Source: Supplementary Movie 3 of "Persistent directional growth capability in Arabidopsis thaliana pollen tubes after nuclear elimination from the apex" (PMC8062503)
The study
A pollen grain holds one vegetative nucleus (VN) and two sperm cells, each with a sperm nucleus (SN). The authors combine genetic changes aimed at the vegetative nucleus and at the sperm cells, and examine nuclear positions and pollen-tube behaviour.

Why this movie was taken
It follows nuclei in living pollen before and after germination in vitro on growth medium. The pollen is from a wit1 wit2 double mutant, lacking two outer nuclear envelope proteins, and also carries SC-cal, a dominant mutant callose synthase expressed only in sperm cells so that callose is deposited around them. Red is H2B-tdTomato, which marks VN and SN. The grey image shows grains and tubes (probably transmitted light; not stated). Two panels, upper and lower, show two examples; the printed labels are the authors' categories with numbers of cases. Spinning-disk confocal Z-series, one every 2 min; the printed clock runs from -36 to 280 min (zero is probably germination; not stated). Scale bar 20 µm.

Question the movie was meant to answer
How do the vegetative nucleus and sperm nuclei behave, and where are they, before and after germination in each example?

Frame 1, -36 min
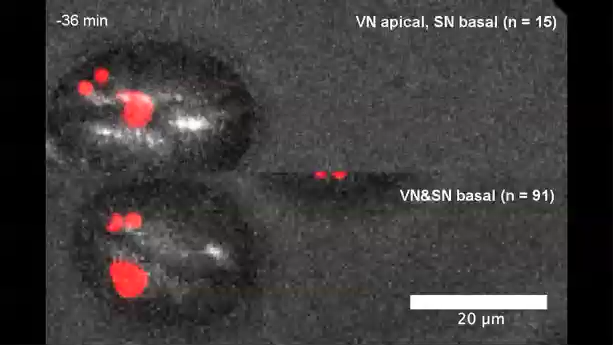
Each Arabidopsis pollen grain is a cell within a cell: a large vegetative cell, which will build the tube, encloses two sperm cells. The vegetative nucleus and sperm cells are normally linked as the male germ unit and travel into the tube together, usually with the vegetative nucleus ahead. In other work, WIT1 and WIT2 belong to the nuclear-envelope complexes that help move the vegetative nucleus; without them it tends to trail the sperm cells. Here the sperm cells also make callose, a wall polymer that probably hinders their movement or their connection with the vegetative nucleus. The experiment therefore asks which nuclei can still enter a tube, and whether a tube grows without them.

Both grains are still ungerminated, with smooth oval outlines and no tube. H2B-tdTomato marks two small, compact sperm nuclei and one larger vegetative nucleus in each. In the upper grain the sperm nuclei lie near one end, with the vegetative nucleus closer to the centre; in the lower, the paired sperm nuclei sit apart from the vegetative nucleus. Centre to centre, the gap is roughly 8 µm in both, suggesting loose association, although callose and physical links are unlabelled. The two nuclei at the panel border probably belong to a neighbouring grain.

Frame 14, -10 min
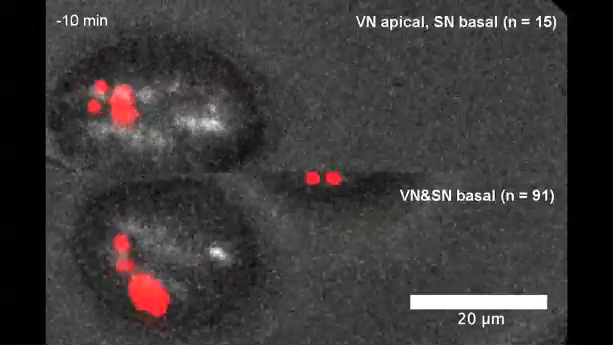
Both pollen grains are still ungerminated, but their cytoplasm is already moving the nuclei. In the lower grain the sperm pair swings from side by side to nearly in line with the vegetative nucleus within about 4 min, then draws closer, until the nearer sperm nucleus lies almost against it. In the upper grain the vegetative nucleus first drifts slightly toward the grain centre, then returns to the sperm end and becomes elongated and lobed; its distance from the sperm pair falls from about 7.5 to 4 µm.

This slow, reversing movement probably reflects actin-driven cytoplasmic streaming, with the vegetative nucleus deforming under the forces on it. So losing WIT1 and WIT2 and adding sperm callose do not freeze nuclei inside the grain. The changing spacing shows that the earlier 8 µm gap was not fixed, but closeness alone cannot prove a physical link. No tube has emerged, so transport into one remains untested.

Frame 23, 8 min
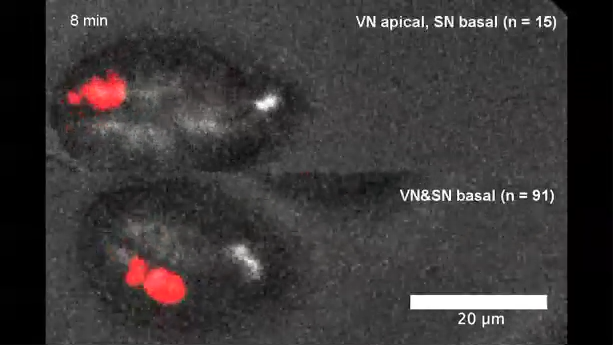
Both vegetative cells now germinate. Turgor probably pushes cytoplasm against a locally weakened wall, while targeted secretion supplies new membrane and wall. The upper grain is still smooth at -2 min and bulges at one end by 0 min, supporting zero as germination, and the lower follows at about 2-4 min. By 8 min each grain has extended roughly 5-6 µm there, into a short, blunt outgrowth rather than a long tube.

Neither outgrowth contains a nucleus, so germination can begin without one at the exit site. In the upper grain, the vegetative nucleus shifts about 3 µm away from the outgrowth and the sperm nuclei crowd against it. This backward step is not by itself a mutant fault: in pollen with intact WIT genes, the vegetative nucleus also moves away from the germination site as the tube emerges [PMC11211427]. In the lower, the sperm pair leaves the vegetative nucleus, lying 7-8 µm away from -4 to 0 min, then rejoins it by 8 min; any link must be slack or absent. The nuclei remain mobile but show no sustained transport toward the tube, and it is too early to call that a failure.

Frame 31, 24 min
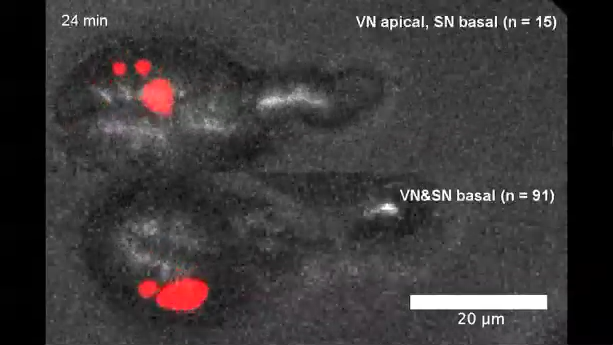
Both vegetative cells now switch from a stalled bulge to rapid tip growth, still with no nucleus in the tube. The outgrowths barely lengthen until about 16 min; the upper tube then extends roughly 12 µm by 24 min, and the lower about 15 µm or more. This pause followed by a burst probably means that secretion at the tip had to become organised before turgor could drive steady extension. In other work, early tube growth runs largely on mRNAs and proteins stored in the grain, which would explain why it needs no nucleus nearby.

The two grains now differ. In the upper one, the vegetative nucleus moves about 8 µm toward the tube, mostly after 18 min, when the tube is elongating; the sperm nuclei also leave the rear end but stay behind it, the nearer about 5 µm away. Transport or bulk cytoplasmic flow could explain this shared advance. In the lower grain, the vegetative nucleus elongates but moves only 2-3 µm, and the visible sperm nucleus stays beside it, so tube growth alone does not pull nuclei forward.

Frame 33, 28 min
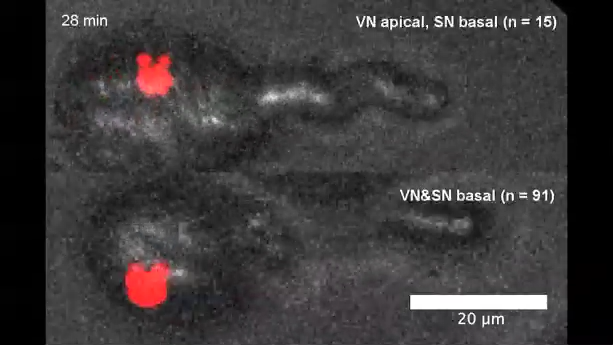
Both vegetative cells keep extending their tubes while all their nuclei stay in the grain, so tip growth is running without a nucleus nearby. The upper tip advances about 9-10 µm in 4 min and the lower roughly 8 µm, a pace that probably reflects sustained secretion at the tip.

The nuclei instead regroup. In the upper grain, the vegetative nucleus stops advancing and shifts 2-3 µm sideways, while the sperm nuclei move about 3-4 µm tubeward until both appear to touch it. In the lower grain, the vegetative nucleus rounds up and moves about 5 µm away from the tube, mostly after 26 min, with both sperm nuclei now against it. This backward step during rapid growth fits streaming or cytoskeletal forces inside the grain better than a pull from the tube. The clusters resemble a male germ unit, but overlap in the imaged depth could mimic contact. The upper grain's earlier shared advance has therefore not become sustained transport.

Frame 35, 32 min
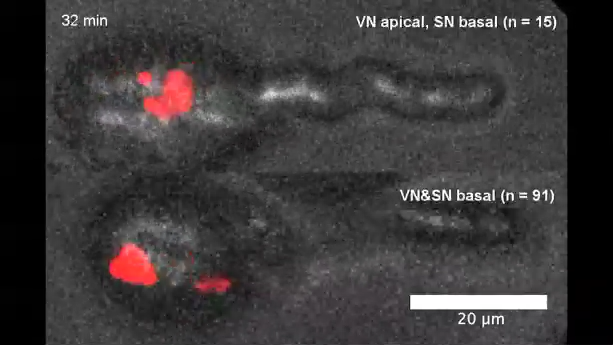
The vegetative cells keep extending their tubes while their nuclei drift apart inside the grains, so the clusters of the previous note were only temporary. In the lower grain, both sperm nuclei have left the vegetative nucleus by 30 min, lying 8-9 µm away, and by 32 min they form one dimmer, elongated signal about 12 µm away, the widest gap noted so far. The sperm pair moves roughly 10 µm tubeward while the vegetative nucleus shifts 3-4 µm the other way and deforms. Opposing cytoplasmic streams or separate cytoskeletal forces would explain this; any remaining link must be weak or very extensible.

In the upper grain, the vegetative nucleus advances about 4 µm toward the tube, leaving one sperm nucleus roughly 5 µm behind; the other probably overlaps its rear lobe. The upper tip meanwhile grows steadily at about 2 µm/min, and the lower extends about 5 µm, still without nuclear entry.

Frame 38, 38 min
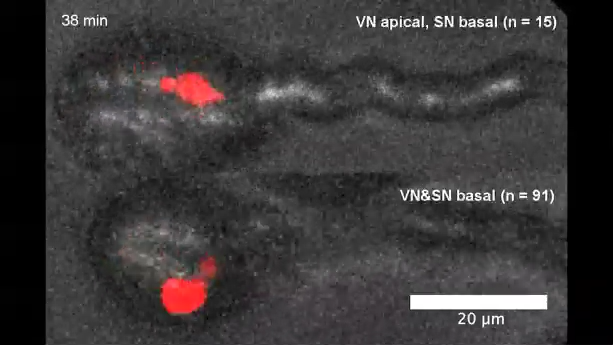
The vegetative cells keep elongating tubes that contain no nuclei, while movement inside the grains repeatedly separates and reunites the nuclei. The upper tip still advances at nearly 2 µm/min, and both tips leave the field by 38 min.

In the lower grain, the sperm nuclei return beside the vegetative nucleus by 34 min, separate to about 8-9 µm by 36 min, then are approached again when the vegetative nucleus itself jumps about 6 µm along the grain flank. It changes from a crescent to an oval to a compact, rounded shape, as expected for a soft nucleus under shifting forces. Reunion within 2 min could reflect an extensible tether, but circulation in a confined grain would also explain it.

In the upper grain, the vegetative nucleus barely advances until 36 min, then moves about 3 µm and tapers toward the tube neck, with the visible sperm nucleus directly behind. This probably marks renewed tubeward force, but earlier advances stalled, so entry is not assured.

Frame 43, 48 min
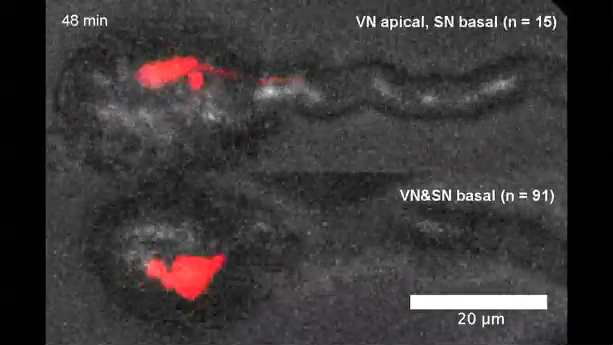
The upper grain's vegetative nucleus now gets its first material into the tube, as a drawn-out thread while its body stays behind. The taper seen at 38 min is lost as the nucleus shifts back, but by 44 min an H2B-tdTomato strand runs from it through the neck. Over the next 4 min the strand's front hardly moves while the nuclear body retreats about 4 µm, stretching the strand from about 10 to 15 µm and thinning it until part is barely visible. Its front is probably held or pulled in the tube while the body is dragged rearward; streaming through the narrow neck could contribute. Without WIT1 and WIT2, other attachments or flow must transmit this force. The visible sperm nucleus sits beside the strand's base and does not follow.

In the lower grain, both sperm nuclei separate from the vegetative nucleus at 40-42 min, rejoin it, and end on the side away from the tube. The vegetative nucleus goes from block to crescent to wedge, still without entering.

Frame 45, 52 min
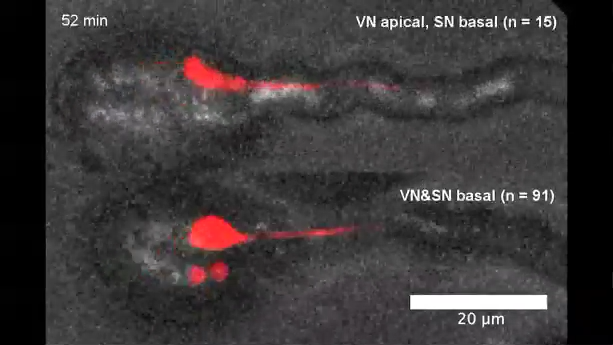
The vegetative nuclei of both grains are now pulled toward their tubes as long threads, almost entirely after 50 min. In the upper grain, the strand's front holds still until 50 min, then advances about 14 µm in 2 min, while the nuclear body reverses its retreat and moves roughly 6 µm to the neck. In the lower grain, the nucleus swings into line with the tube and its short beak becomes a strand about 20 µm long, leaving a teardrop body behind. These fronts move at about 7-11 µm/min, faster than the 2 µm/min measured for the upper tip, so tip growth alone is not reeling them in. Actomyosin-driven streaming or motors gripping part of the envelope is likelier, despite the loss of WIT1 and WIT2.

The lower sperm nuclei touch the vegetative nucleus at 50 min, then move about 4 µm tubeward but separate from it. The upper pair, distinct at 50 min, is no longer resolved; a knob at the vegetative nucleus's front may be one. No sperm nucleus clearly enters a tube.

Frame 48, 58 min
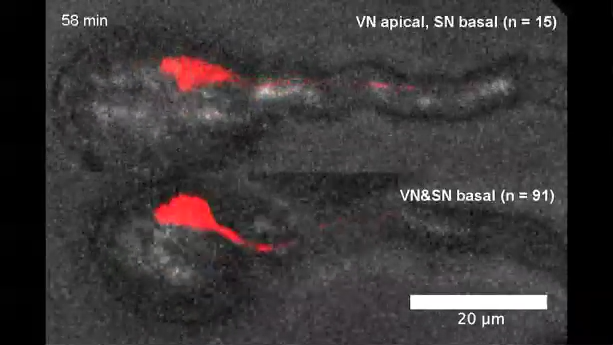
Both vegetative nuclei are now in a tug-of-war: the front of each thread stays put in or near the tube while the body slips back into the grain, so the fast tubeward advance at 50-52 min has stalled. In the upper grain, the distal H2B-tdTomato advances no more than about 2 µm, while the body retreats roughly 3 µm and the thread between them fades to scattered traces. The front is probably anchored to the cytoskeleton while chromatin drains or is pulled from the thread, although breakage cannot be excluded. In the lower grain, chromatin gathers in a thick section of thread by 56 min, then the body moves about 5 µm back and sideways, bending the strand.

The upper sperm nuclei reappear on the grain side of the vegetative nucleus at 54-56 min, so the knob at its front was probably not one. The lower pair moves about 7 µm away from the tube by 56 min without the thread following, then is no longer resolved, perhaps overlapping the vegetative nucleus. Neither pair is seen entering a tube.

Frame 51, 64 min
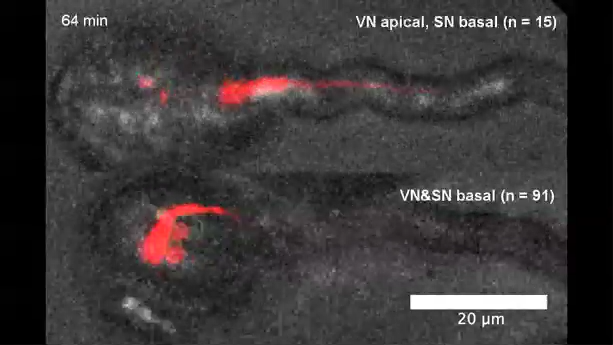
The two vegetative nuclei now part ways: the upper one is drawn into the neck of its tube with its rear still on the grain side, while the lower one loses its foothold and recoils into the grain. In the upper grain, the thread first shortens by about 9 µm by 60 min, then reaches forward again. The body follows, slowly to 62 min and then roughly 6 µm in 2 min, squeezing into the neck as a narrow rod. The strand's continuity at 64 min argues against lasting breakage, and its brief recoil suggests that grip on its front is renewable rather than a fixed anchor. Both sperm nuclei move slightly tubeward, then about 3 µm back as the vegetative nucleus advances, so any link is too weak or too slack to tow them, possibly because of their callose.

In the lower grain, the thread has withdrawn from the tube by 60 min and then bends into a hook. The sperm nuclei reappear behind the vegetative nucleus, consistent with earlier overlap, and end against its flank.

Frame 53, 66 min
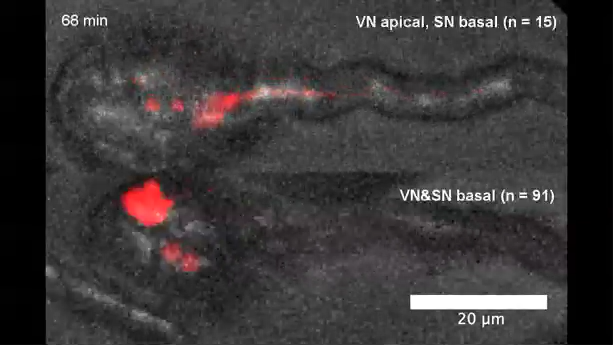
Both vegetative nuclei lose tubeward ground by the printed 68 min, so the forces pulling them toward the tube are not yet sustained. In the upper grain, the nucleus still advances to 66 min, its thread reaching about 6 µm farther. By 68 min its main mass has slid back through the neck, its rear by roughly 5 µm, while the thread thins to faint traces far along the tube. The front is probably still held as the body is dragged backward. The sperm nuclei meanwhile move 3-4 µm tubeward, so opposing streams or separate forces probably act within one grain.

In the lower grain, the vegetative nucleus absorbs its hooked thread by 66 min and rounds up, suggesting that tension was released and the deformation was largely reversible. By 68 min it has moved about 7 µm away from the tube and become angular, leaving the centre of the sperm pair about 9 µm from it. The sperm nuclei stay together, consistent with a firmer bond between them than to the vegetative nucleus.

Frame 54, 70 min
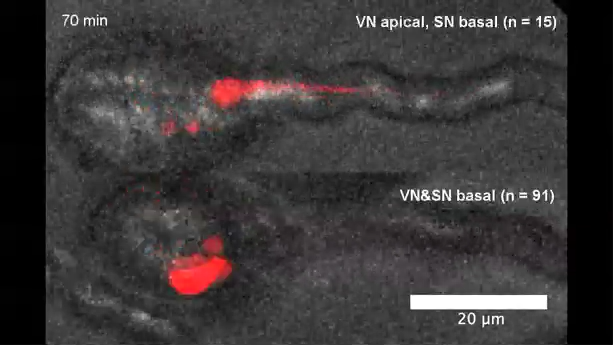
The vegetative nuclei of both grains reverse direction again within 2 min, so the forces on them are still alternating rather than building into steady transport. In the upper grain, the body regains about 2-3 µm toward the neck and rounds into a knob there. H2B-tdTomato fills a stout taper and brightens several µm farther along the thread that had thinned at 68 min. This supports a thread that stayed continuous and held at its front, now refilled as chromatin is pulled or squeezed forward. The sperm nuclei shift about 4 µm, mostly sideways, keeping their spacing while the gap to the vegetative nucleus widens slightly.

In the lower grain, the vegetative nucleus crosses about 13 µm to the opposite flank and becomes a crescent, its hollow side facing the sperm nuclei. It closes most of the 9 µm gap itself. At about 6 µm/min, this sweep probably reflects circulating cytoplasm, although recoil of an extensible link remains possible. One sperm nucleus is clear; the other probably overlaps the crescent. Neither grain's sperm nuclei enter a tube.

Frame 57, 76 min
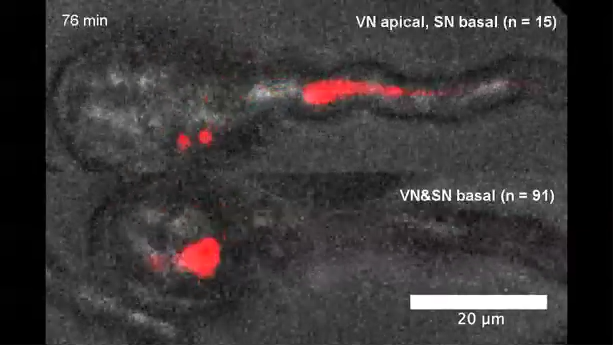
The upper grain's vegetative nucleus now passes completely into the tube and leaves its sperm cells behind. Until 74 min its body stays at the neck, but within the next 2 min its rear advances about 13 µm, and the thread's front reaches much farther along the tube. At about 6-7 µm/min, this probably reflects tubeward streaming or actomyosin pull finally freeing the body from the narrow neck.

The sperm nuclei first move about 3 µm tubeward, nearly reaching the vegetative nucleus at 72 min, then drift slightly back and stay in the grain as it departs. The gap widens to about 16 µm, so any remaining link does not tow them; their callose is a likely reason.

In the lower grain, all nuclei keep circulating. The sperm pair moves to the side away from the tube, then the vegetative nucleus swings about 9 µm from it by 74 min and returns as a wedge tapering toward the one clear sperm nucleus. That could reflect tethering, but overlap with the second sperm nucleus is equally plausible.

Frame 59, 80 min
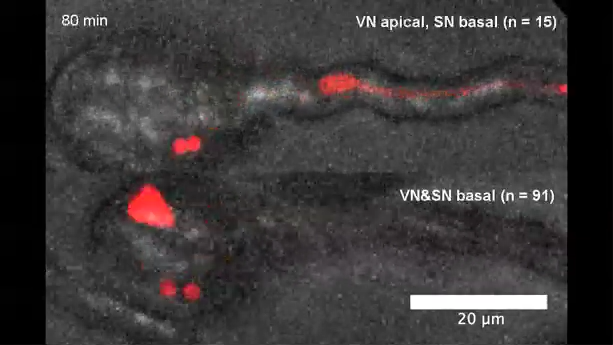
The upper grain's vegetative nucleus is now being drawn out along its tube rather than moving as one body. Its rear advances only about 2-3 µm by 78 min and then stays put, while its bulky part shrinks and dims and H2B-tdTomato spreads along a thread reaching the edge of the field. A knot of chromatin moves ahead by about 9 µm in the first 2 min and may be the spot at the field edge at 80 min. The front is probably still pulled by motors or streaming while chromatin flows into it from the lagging body. The sperm nuclei draw together and slip back about 3 µm, widening the gap to about 20 µm, so no tow is evident.

In the lower grain, the vegetative nucleus sweeps about 13 µm along the flank while the sperm pair moves in the same rotational sense, ending about 13 µm apart, as a circulating stream would produce. The second sperm nucleus appears where the earlier wedge tapered, favouring overlap over tethering.

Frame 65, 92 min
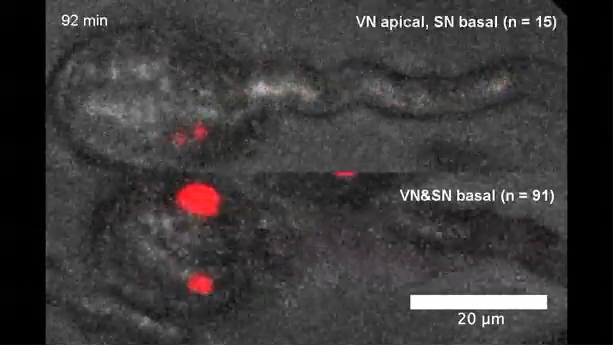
The upper grain's vegetative nucleus completes its escape, while the sperm nuclei stay in the grain. The lagging body I described at 80 min had only paused: its rear advances about 15 µm by 82 min and another 10 µm by 84 min as a tapered streak, then leaves the field by 86 min. At 5-8 µm/min, active pulling or streaming probably moves the whole nucleus, with no clear chromatin mass left behind. The sperm nuclei move about 3 µm tubeward as it departs, then drift back and dim, probably shifting in depth. The nuclei have now separated as in the authors' "VN apical, SN basal" class.

In the lower grain, the vegetative nucleus sweeps about 8 µm toward the tube side by 82 min, becoming faint and diffuse, perhaps by moving in depth. It then drifts to the flank and is a bright, compact oval by 90 min. The gap to the sperm pair closes to about 7 µm, then reopens to 12 µm, as circulation without a short, tight link would allow. The sperm nuclei merge into one signal, probably by overlap.

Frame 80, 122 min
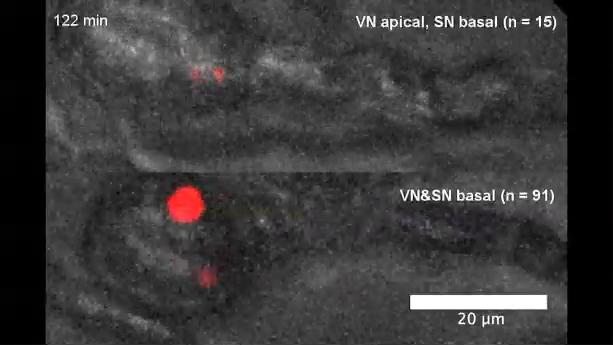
The two pollen grains now hold different sets of nuclei, which keep shifting: the upper has only its sperm nuclei, its vegetative nucleus having left view along the tube, and the lower still holds all three, with none in the visible tube. In the upper grain, the sperm nuclei move about 5 µm nearer the axis of the tube by 96 min, then mainly rotate as a pair about 3 µm apart without entering the neck. Part of their displacement is the whole grain shifting, and their dimming probably reflects depth or bleaching.

In the lower grain, the vegetative nucleus stays on one flank, within a range of about 6 µm, while changing from block to tapered oval to a round body 5-6 µm across. Weaker streaming forces could explain this, though end-on viewing could also make it look round. Its H2B-tdTomato turns weak and ragged at 110 min and is bright and compact again at 112 min, so a brief move in depth is likelier than chromatin loss. The nearer sperm nucleus comes to about 7 µm at 96 min, but the pair is back at nearly 14 µm by 102 min, then fades. The vegetative nucleus does not follow, again arguing against a short tether. Tip growth is out of view, so its continuation cannot be judged.

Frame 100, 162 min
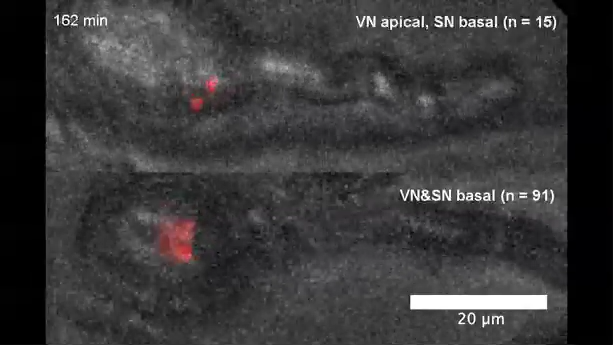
The remaining nuclei keep moving inside both grains, and none enters a tube. In the upper grain, the sperm nuclei retreat about 10 µm from the tube side by 136 min, return by 146 min, slip back about 5 µm and return again by 154 min, staying about 3 µm apart. These repeated, reversible trips fit continued cytoplasmic circulation and a firm bond between the sperm cells, with no pull toward the departed vegetative nucleus.

In the lower grain, the vegetative nucleus moves 6-7 µm to the tube side by 136 min, but sends no thread into the tube. It blurs and dims on the way, at 132 min, and is compact and bright again at 134 min. The sperm pair approaches as well, closing the gap from about 11 to about 5 µm, and probably overlaps it by 162 min. The vegetative nucleus's H2B-tdTomato then stays intense until 154 min and drops within 2 min to a weak, diffuse signal. A shift in depth, as the quick recovery at 134 min suggests, or looser chromatin could explain this; bleaching is unlikely because the drop is sudden and the sperm signals persist. Nothing yet shows nuclear breakdown.

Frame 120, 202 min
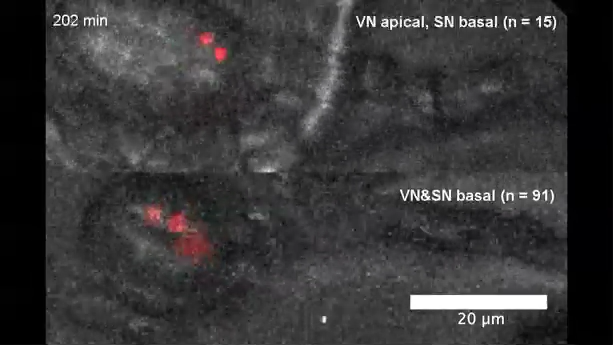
Both grains keep their remaining nuclei circulating, with no new entry into a tube. In the lower grain, the vegetative nucleus moves about 6 µm back to the flank by 176 min and becomes bright and compact again, then dims and blurs as it leaves the flank by 202 min. This reversal fits a change in depth, or possibly in compaction, rather than chromatin loss. The sperm nuclei separate from it after 176 min, and by 188 min all three are in a row that pivots roughly 45° by 202 min, the nearer sperm nucleus staying 4-6 µm from the vegetative nucleus. Earlier separations argued against a short tether; a long, extensible link could produce this row, but so could shared streaming.

In the upper grain, the sperm nuclei move back about 6 µm by 196 min and forward about 8 µm by 202 min, still paired. A bright process crosses its tube at roughly 2 µm/min, the earlier tip-growth pace, so it is probably a neighbour's growing pollen tube.

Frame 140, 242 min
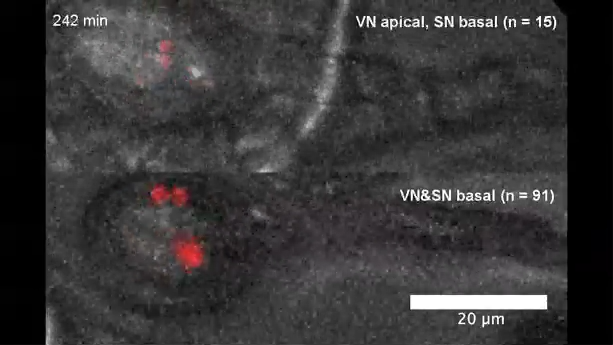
Cytoplasmic streaming probably still carries the trapped nuclei around both grains, and none enters a tube. In the upper grain, the sperm pair leaves the tube side by 208 min and shifts to and fro along one flank. Between 222 and 226 min it crosses about 11 µm to the opposite flank on the tube side, then is carried about 11 µm away from the tube within 2 min, before returning toward the middle. At 5-6 µm/min, this is close to the speed of the earlier vegetative-nucleus sweeps, so callose-coated sperm cells remain mobile inside the grain. The two nuclei turn and briefly merge but separate again by only 2-3 µm, so the sperm cells still seem bound to each other.

In the lower grain, the three-nucleus row breaks by 210 min, weakening the idea of a linking tether; the gap to the vegetative nucleus varies between about 4 and 8 µm. That nucleus moves about 6 µm away from the tube by 222 min, then back by 242 min. Its H2B-tdTomato brightens and dims repeatedly, favouring depth changes over chromatin loss.

The presumed neighbouring tube now spans the upper panel as an unmoving shaft: its tip has passed out of view, so whether it still grows cannot be judged.

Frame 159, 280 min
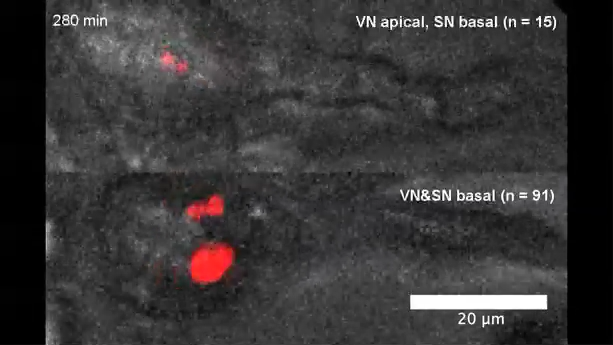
Neither grain delivers sperm to its tube by the end of the recording, although both still move their nuclei nearly five hours after germination. In the upper grain, the sperm pair reaches about 5 µm farther tubeward by 254 min, shifts toward one flank by 268 min, then swings back, its nuclei about 2-3 µm apart. Only its vegetative nucleus entered the tube, matching "VN apical, SN basal".

In the lower grain, the vegetative nucleus regains strong H2B-tdTomato by 248 min and keeps it, supporting depth change over chromatin loss. It changes between round and oval but remains compact, with no new thread. From 268 to 280 min all three nuclei shift about 4 µm tubeward, while the gap to the sperm pair narrows from about 11 to 8 µm; shared streaming or a long, slack link could explain this. They finish "VN&SN basal".

Both grains grew tubes before any nucleus entered, so early growth did not require nuclear entry; wild-type tubes also start this way, the vegetative nucleus following when the tube averages 56 µm [PMC11211427]. What is abnormal here is the lasting retention, to which sperm callose probably contributes.

